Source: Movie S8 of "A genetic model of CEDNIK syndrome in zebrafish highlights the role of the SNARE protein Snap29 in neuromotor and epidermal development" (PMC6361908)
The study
The authors make zebrafish lacking Snap29, a membrane-fusion protein whose loss in humans causes the neurocutaneous syndrome CEDNIK, and examine the effects on development, including nerves and muscles.

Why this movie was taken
It belongs to a twitching assay, which counts the spontaneous movements that young embryos make inside the chorion (the transparent egg envelope). The embryos are about 26 hours post fertilization and were injected with 1.7 ng of a splice-blocking snap29 Morpholino to deplete Snap29. Companion movies show uninjected embryos and snap25 and bdnf morphants; this file has no control in it. It is a single greyscale view, without fluorescent markers, of a group of embryos in a Petri dish, filmed with a digital camera on a stereomicroscope. Each recording lasted 1 minute according to the methods; no clock or scale bar is visible in the frames seen, and the frame interval is not stated. Many frames in the file are repeats (about 334 distinct of 1001).

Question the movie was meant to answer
How often does each snap29 morphant embryo move spontaneously within its chorion?

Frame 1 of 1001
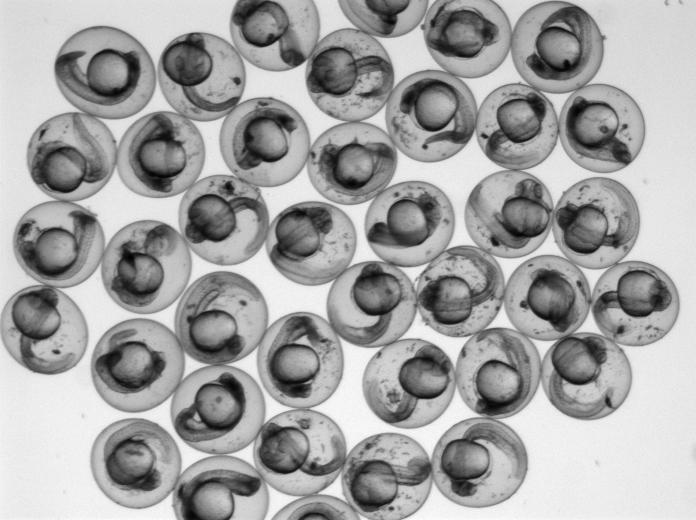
Nearly forty snap29 morphants, about a day old, lie curled inside their chorions, each with its head and trunk wrapped around the yolk and a tail long enough to bend freely. Faint segmental banding along some tails marks the somite-derived muscle that powers movement.

From other work, zebrafish at this age coil without sensory input. Pacemaker-like spinal interneurons, coupled to motor neurons largely by gap junctions, fire periodic bursts. Motor neurons then release acetylcholine onto the muscle of one side, which contracts and bends the trunk and tail. Coiling peaks at about 19 hours (PMC10293418) and is less frequent by 26, so pauses between coils are expected even in healthy embryos.

Single coils need little chemical transmission within the cord, but at about this age glutamate input adds double coils (PMC4179717), and the neuromuscular junction depends on SNARE-driven vesicle fusion. Snap25 is the main SNARE of its family there. Snap29 acts more broadly in membrane trafficking and autophagy and may restrain release: cultured neurons depleted of it transmit more efficiently (PMC6551745). Depletion could therefore raise or lower twitching, through synapses, axon growth or muscle, which a count of movements cannot separate.

These embryos have formed heads, trunks and tails, so body patterning has broadly proceeded. One still frame cannot tell a resting curl from an active contraction.

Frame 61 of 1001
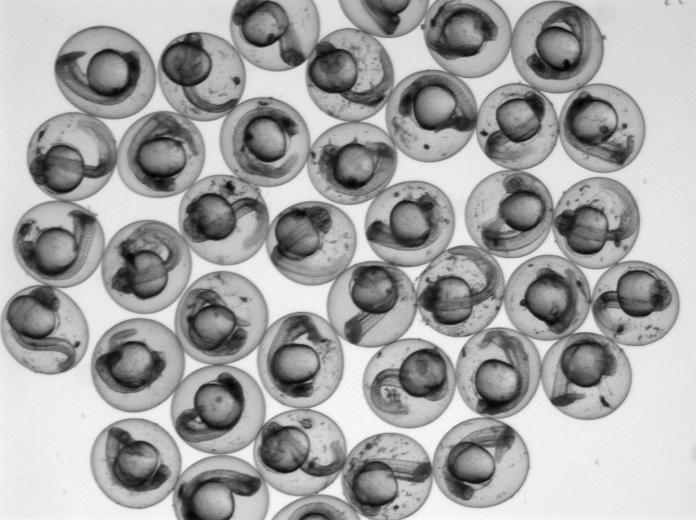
The morphants' spinal motor circuits are active: at least fifteen of the nearly forty embryos change posture over this interval, flipping the tail to a new side or rolling head and yolk together. Each probably contracts the muscle on one side of its trunk. Pushing against the chorion, it swings the whole body, since nothing anchors it in the surrounding fluid.

The shifts are staggered. Some embryos turn early, others only at the end, and neighbours in contact often stay still, which favours a separate pacemaker in each embryo over a shared jolt to the dish. Most shifts are abrupt and the new posture then holds, as after a brief burst; one embryo reorients twice in quick succession.

Movement this large means that motor neurons can still drive muscle, so Snap29 depletion has not abolished neuromuscular transmission, though residual protein or Snap25 could sustain it. Without a clock or control, whether this rate is abnormal stays open, and small rolls may be passive settling.

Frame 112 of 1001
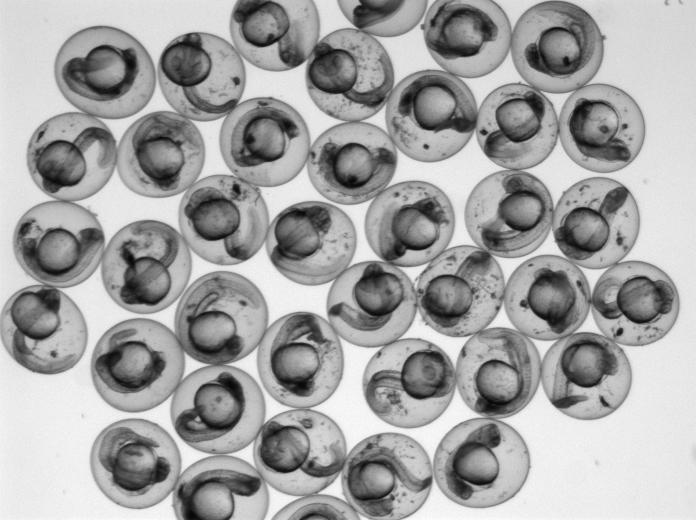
The morphants' spinal circuits keep firing bursts: about two thirds of the embryos move over this interval while the rest hold still. Activity passes between individuals, with some turning early and then resting and others quiet until the end, which again fits independent pacemakers.

Individual embryos also repeat. One at the left edge rolls, then swings its tail through a second posture. Another, two chorions further in and not touching it, bends its tail briefly, pauses, and about thirty frames later sweeps it to the opposite side of the chorion. Alternating left and right bursts could do this, though rolling hides which side contracted. Another, near the middle of the group, twists and is back almost where it began by the end, as expected when muscle contracts and relaxes, so comparing only start and end postures undercounts twitches.

Snap29-depleted motor circuits can evidently drive repeated contractions, with pauses short enough for some embryos to twitch twice within the interval. Without a reliable time base or control I cannot call the rate raised or lowered.

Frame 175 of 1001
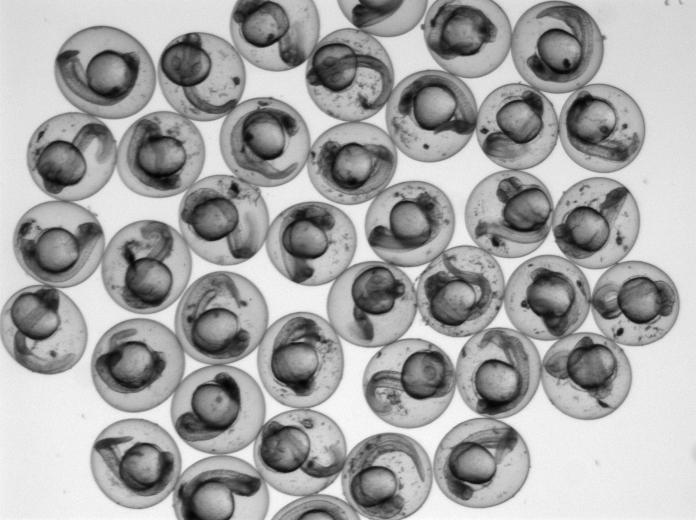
The morphants' motor circuits keep producing bursts, and embryos differ widely in how often they fire. One at the right of the lower group changes posture repeatedly, carrying its tail around the chorion before rolling again at the end. Its motor neurons and muscle evidently recover between contractions. Two nearby embryos hold their postures throughout, perhaps between bursts.

Two others recoil: one flips its yolk and trunk early and soon settles near its starting pose, and another coils briefly late on and returns. The body probably springs back as muscle relaxes, though an opposite-side contraction could also restore it.

Near the end, several neighbours move almost together, one abruptly curling its tail over the yolk after long stillness. Touch could contribute, since zebrafish this age respond to it, but an embryo among them stays put, so coincident bursts remain plausible.

A splice-blocking Morpholino spares already-spliced maternal mRNA, so residual Snap29 may support this activity.

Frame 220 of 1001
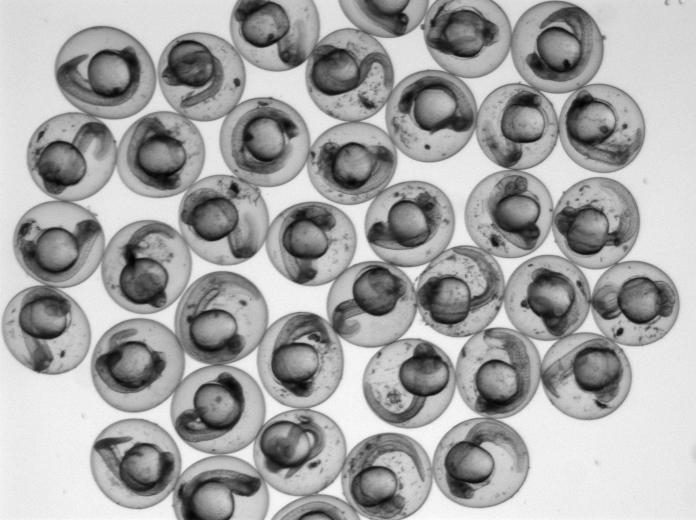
The morphants' motor circuits keep firing, and this interval shows the likely shape of single coils: a fast, tight bend, then a looser curl that lasts. Low in the group, one embryo rests, then folds its tail tightly beside the yolk while its head turns. By the next view the tail has opened into a wide arc against the chorion, which it holds to the end. Muscle on one side probably contracted and then relaxed, leaving a passive curl shaped by the chorion, so a held posture need not mean sustained contraction.

Its upper-left neighbour lashes its tail outward in an S-bend and then returns to its earlier curl; one count would cover both phases. The lowest right-hand embryo instead re-bends several times, suggesting repeated bursts.

Three separated embryos reposition their tails only at the end, while about a third of the group barely moves. Snap29 depletion thus leaves both contraction and relaxation working, but a subtle change in rate remains untested.

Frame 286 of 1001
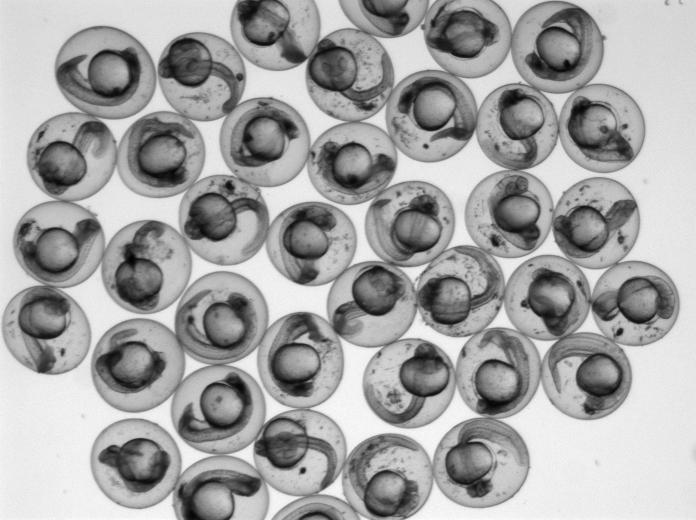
The morphants' spinal circuits seem to fire in short bouts separated by rest. The lowest right-hand embryo, which re-bent repeatedly before, throws its tail into one more S-bend, swings it out along the chorion, and then barely moves. Two neighbours to its left also shift early and then settle, so shared touch could have contributed, although other embryos in contact stay still.

An embryo left of centre gives a clear pair of events: after resting, it coils tightly over its yolk, springs back almost to its starting pose and pauses, then turns until its head lies on the yolk's other side. The first event looks like one burst followed by relaxation; the second is probably a new burst. Just below it, another embryo starts suddenly from a long rest and extends its folded tail within about ten frames, then settles. So abrupt a start points to a weak contraction rather than passive unfolding.

A few separated embryos move only at the end, while roughly a third hold still. Snap29-depleted muscle thus still recovers and contracts again, but pauses this uneven make short counts unreliable for any one embryo.

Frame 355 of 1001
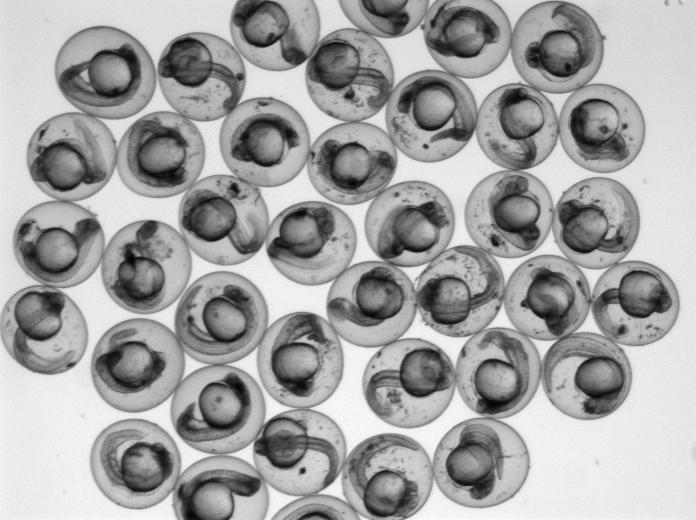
The morphants' motor circuits keep firing discrete bursts, and similar-looking coils end in different ways. Near the middle of the group, one embryo rests, pulls its tail tightly against the yolk, then springs back almost to its starting pose and stays there, consistent with one contraction followed by relaxation. Its right-hand neighbour also folds its tail tightly after a rest, but opens into a new posture with the tail on the other side of the chorion. Whether a twitch leaves a lasting shift therefore probably depends on how the body slides and lodges, not only on burst strength.

Two touching embryos above them change posture at about the same time as the one that springs back, yet the embryo beside them stays still, so a common jolt remains unlikely.

The lowest right-hand embryo stays quiet for most of the interval and then coils again, supporting bouts separated by rest. An upper-left embryo instead repositions repeatedly. Snap29 depletion has left these circuits able to restart after pauses.

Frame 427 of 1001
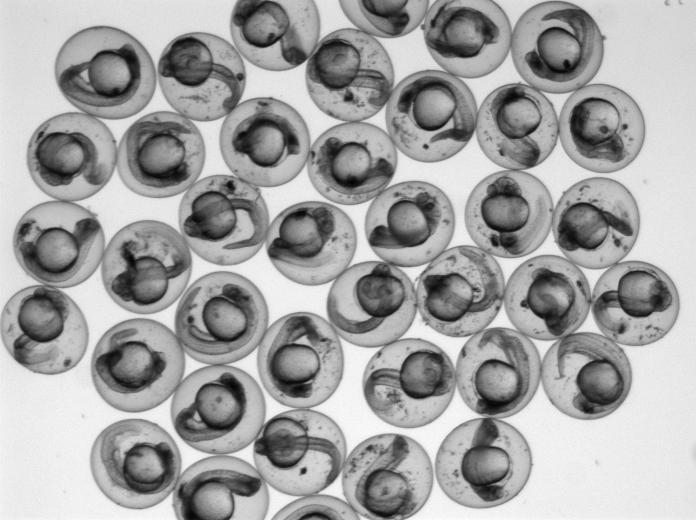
The morphants' motor circuits keep firing staggered bursts, and several coils now show contraction giving way to slower recovery. Low on the right, one embryo rapidly folds its tail against the yolk, then unfolds over the next few views to almost its starting arc and stays there. Its right-hand neighbour folds next, but opens into a looser hook that it holds. An embryo just above them rests until later, folds, and is still widening its arc at the end. Probably one side's muscle shortens quickly, then relaxes while the elastic body reopens against fluid and chorion, so Snap29-depleted muscle still disengages after a burst.

The order could suggest touch passing between neighbours, but two other embryos in contact with them hold still, so independent pacemakers remain likelier.

The lowest right-hand embryo repositions early, turns again, then rests, fitting bouts. A few scattered embryos move only at the end, and their strongly bent tails may be caught mid-coil.

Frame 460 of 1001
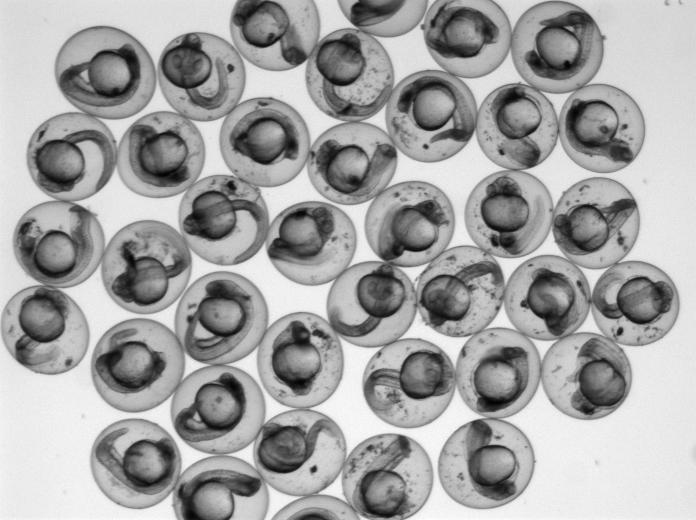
The morphants' spinal circuits fire more bursts, and the outcome supports my guess that some strongly bent tails were caught mid-coil. Left of centre, one embryo's hooked tail springs open to a wide arc by the next view and stays there. At the left edge, another embryo's folded tail takes longer to unfold, then also holds its arc. Muscle relaxation with elastic recoil probably explains both.

Midway, several separated embryos fold after resting, then reopen. One near the top draws its tail beneath the yolk, opens it into a U, and then spreads it along the chorion. Another near the middle finishes with its tail on the opposite side. Intervening embryos stay still, so chance overlap of independent bursts remains likelier than a shared jolt.

The lowest right-hand embryo turns back and forth several times with short pauses, extending its bout. At least six embryos move only at the end, two of them touching, while roughly a third of the group stays quiet. Snap29-depleted circuits thus show no obvious run-down.

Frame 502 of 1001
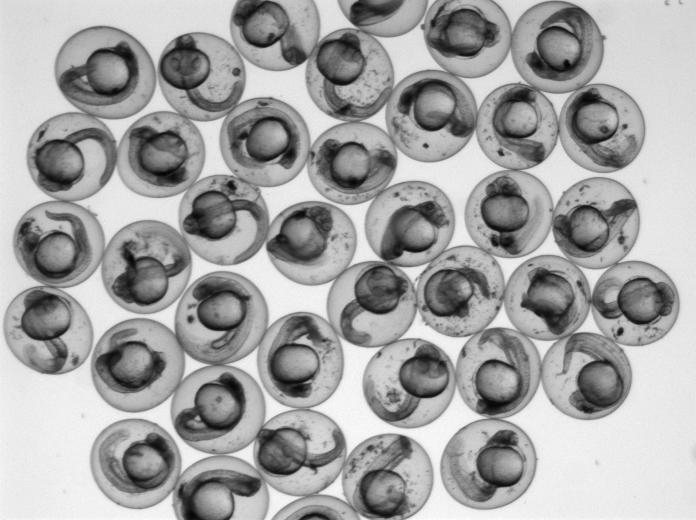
The morphants' motor circuits keep firing, and this interval separates the quick coil from the slower recovery more clearly. Three embryos that ended the last interval tightly folded, one near the middle of the lower group and two touching on its right, now open their tails over successive views into wide arcs that they hold. Muscle relaxation with elastic recoil probably explains this, so their strongly bent poses were again mid-coil rather than resting.

Further bursts start in sequence among three neighbours. One embryo rests, flings its tail into an S-bend and settles in a broad U with its head turned; the embryo above then swings and hooks its tail; that one's right-hand neighbour folds only at the end. Chorion contact could relay touch along this chain, but the staggered timing also fits independent pacemakers.

The lowest right-hand embryo repositions almost throughout before its tail opens wide, so its bouts can be long and pauses brief. Snap29-depleted muscle shows no obvious fatigue, though the rate still lacks a control.

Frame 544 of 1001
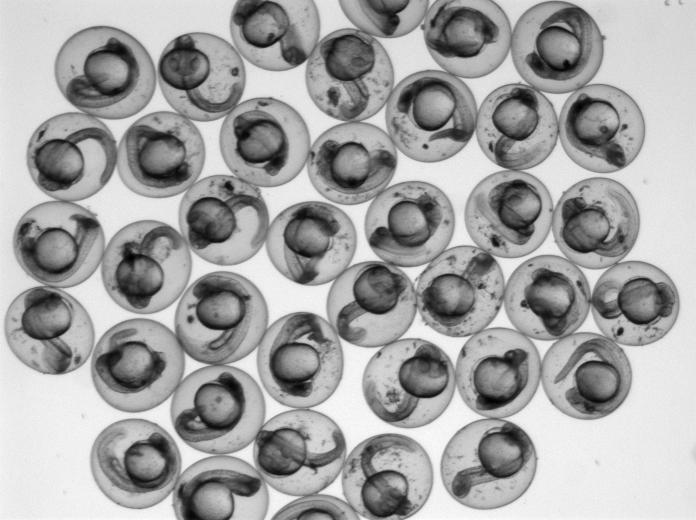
The morphants' spinal circuits keep firing, and one embryo gives the fullest coil sequence so far. At the right of the lower group, it rests, throws its tail outward in an S-bend, folds it tightly against the yolk by the next view, then reopens more slowly almost to its starting arc. A brief wave of muscle activity along the body, followed by relaxation and elastic recoil, probably explains this. Its left-hand neighbour folds only at the end, probably caught mid-coil.

Higher up, two embryos coil at the same time after resting while the one between them stays still, then rolls in the next view. Overlapping pacemaker bursts fit the pair; contact could have triggered the third.

The lowest right-hand embryo turns early, then mostly rests, so its long bout has eased. Several touching embryos at lower left barely move, again arguing against a dish-wide jolt. Their stillness could be a normal pause or weaker drive; without a control, neither can be attributed to Snap29 loss.

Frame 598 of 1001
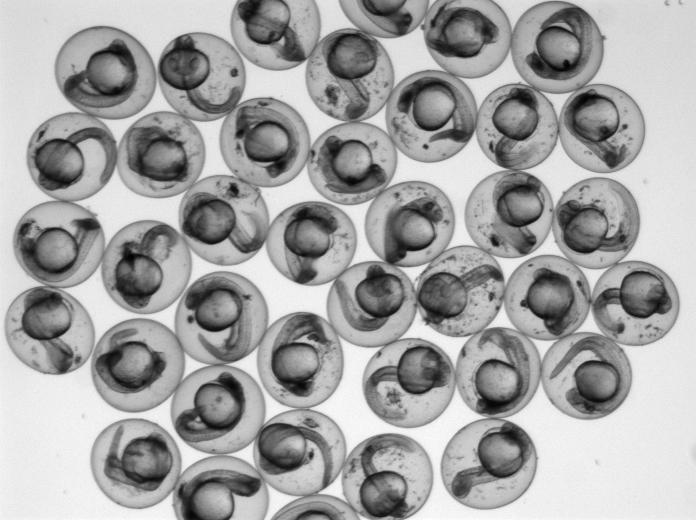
The morphants' motor circuits keep firing, and the bends again pass through a tight phase before a slower opening. In the middle of the group, one embryo rests, loops its tail tightly beside the yolk, then spreads it outward over the next two views, as expected if one side's muscle shortens briefly and then relaxes. Below it, another throws its tail into an S-bend and ends with it across the chorion. Their neighbour to the left coils over its yolk early and is back in its starting pose by the next view.

The embryo I thought was caught mid-coil stays folded for one more view before opening into a wide arc, so its contraction was probably sustained or repeated.

Several embryos move close together late on, some touching, but others in contact stay still, so a shared jolt remains unlikely. The lowest right-hand embryo, earlier so active, now rests throughout, strengthening the case for bouts with long pauses rather than a steady individual rate.

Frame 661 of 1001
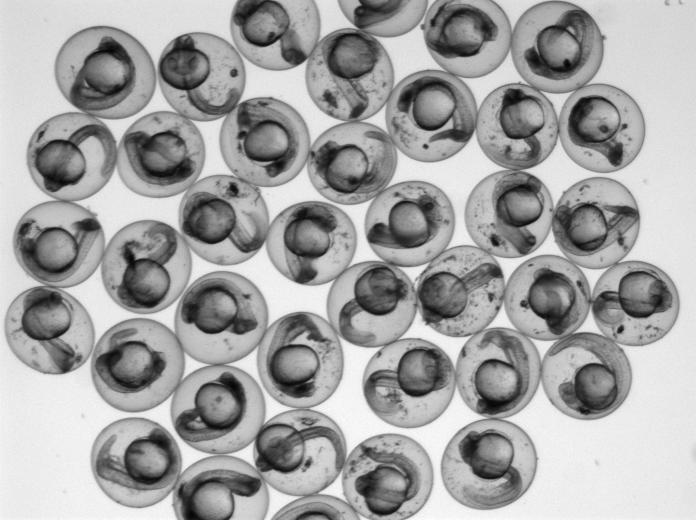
The morphants' motor circuits keep firing, and one embryo now repeats nearly the same coil. Left of centre, it rests, folds its tail against the yolk, reopens to its starting arc, holds that, then folds again at the end. Two separate pacemaker bursts with full relaxation between them probably explain this, so its Snap29-depleted muscle recovers and can be driven again.

At the right edge of the lower group, another embryo strings several movements together: it folds its tail, reopens it to a hook, folds again and rolls, then flings the tail out into a wide arc that it holds. Repeated bursts, probably two or three, explain this better than one contraction with a slow recovery. The lowest right-hand embryo ends its long rest, rolling and swinging its tail beneath the yolk, as bouts with pauses predict.

Two touching embryos near the middle move almost together late on; contact may have contributed, yet a third embryo touching the lower one stays still. About a third of the group does not move, so bursts remain unevenly distributed between embryos over this interval.

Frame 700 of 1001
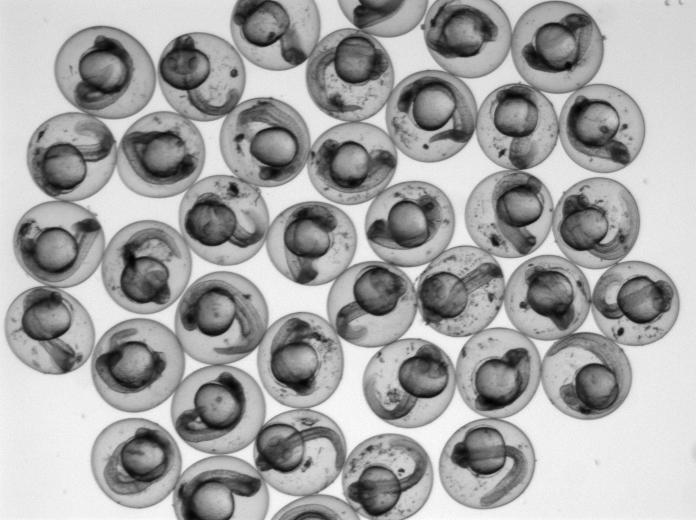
The morphants' motor circuits are still firing, and one embryo now gives two nearly identical coils close together. In the middle of the lower group, it folds its tail tightly against the yolk by the first view, reopens over the next two to its starting arc, holds that briefly, then folds again at the end in almost the same pose. The same side's muscle probably contracted both times, so successive bursts need not alternate left and right, and full relaxation between them lets each begin from rest. Its right-hand neighbour, in contact with it, stays still through both coils, so touch from a moving neighbour does not reliably evoke a twitch.

The embryo left of centre that ended the last interval folded now opens into an arc and rests, completing its second coil. The lowest right-hand embryo repositions in nearly every view, back in a sustained bout. Many others barely move, so activity remains uneven across these Snap29-depleted embryos.

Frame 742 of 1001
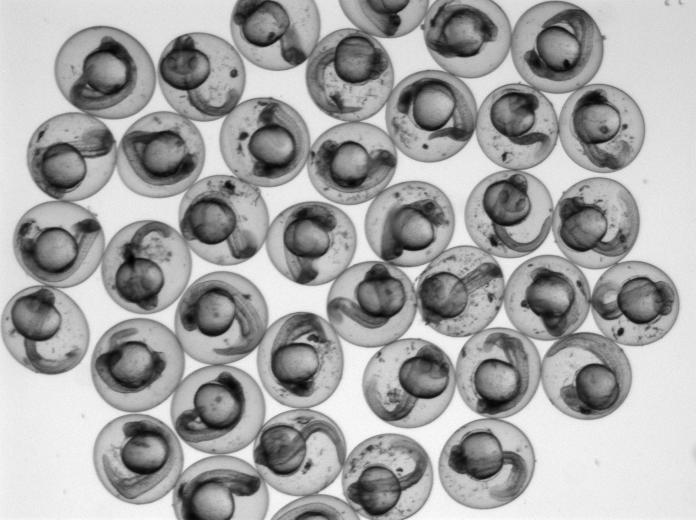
The morphants' motor circuits fire more staggered bursts. One embryo right of centre shows a clear contraction and recovery: after resting, it rolls and loops its tail tightly beneath the yolk, then the loop widens over several views into an arc along the chorion that it holds. Fast muscle shortening, then relaxation and elastic recoil, would explain this. An embryo above and to its left tucks its tail and is almost back in its starting pose two views later, so that coil vanishes from a start-to-end comparison. The embryo directly above bends its tail in successive views, passing through an S-bend, so it probably fires repeated or alternating bursts.

These embryos start close together, but several touching them stay still, so contact is at most a partial trigger. The lower-group embryo that ended folded reopens by the next view and rests, completing its second coil. The lowest right-hand embryo turns early, then mostly holds its hook. At the left edge, one embryo's tail sweep accompanies a small shift of its chorion, perhaps because the tail pushes against it.

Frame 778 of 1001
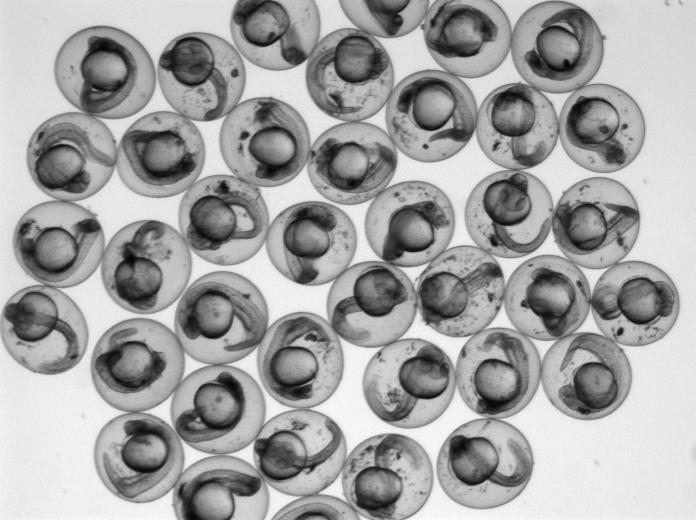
The morphants' motor circuits keep firing bursts, separated by rests of very different length. Near the middle of the group, one embryo already in an S-bend folds its tail beneath the yolk, and within about four frames has rolled and swung the tail into an S-bend on the other side. It then opens into a broad arc and holds it. Two bends this close, apparently on opposite sides, look like the double coils known from other work at this age, which need glutamate input within the cord (PMC4179717), though the roll makes the side uncertain.

Low in the group, another embryo folds its tail across the yolk, reopens it, then folds and reopens again, so a second burst probably follows soon after the first. Its left-hand neighbour flips its tail once at the start and then rests. The lowest right-hand embryo holds its hook, then resumes repeated bending, supporting bouts.

Late on, three separated embryos on the left side leave rests close together: one rolls, one sweeps its tail, and one folds and reopens. Embryos between them stay still, so coincident independent bursts remain likelier than a shared jolt. Snap29 depletion still leaves resting circuits able to restart.

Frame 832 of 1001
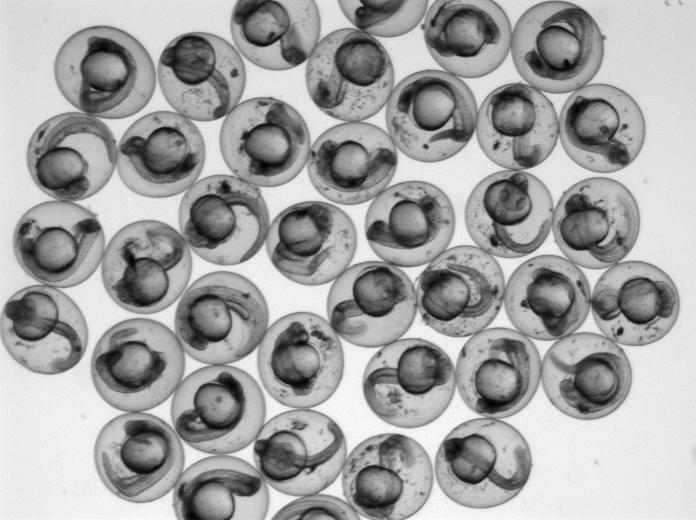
The morphants' motor circuits keep firing, and one embryo in the lower group again coils twice in close succession. After resting, it folds its tail tightly against the yolk, opens it into an arc over the next two views, then refolds and has reopened by the end. Two pacemaker bursts separated by muscle relaxation probably explain this, as in the earlier repeated coils.

Right of the group's middle, another embryo leaves a long rest with its tail outstretched: it rolls and pulls the tail tightly around the yolk, then loosens it into a U by the next view. Its left-hand neighbour, with chorions touching, stays still throughout, so a vigorous coil need not trigger a twitch next door.

Three separated embryos left of the middle stir only at the end. One of them is tightly folded, perhaps caught mid-coil. Many others barely move, so Snap29-depleted circuits still fire without obvious run-down, but unevenly between embryos.

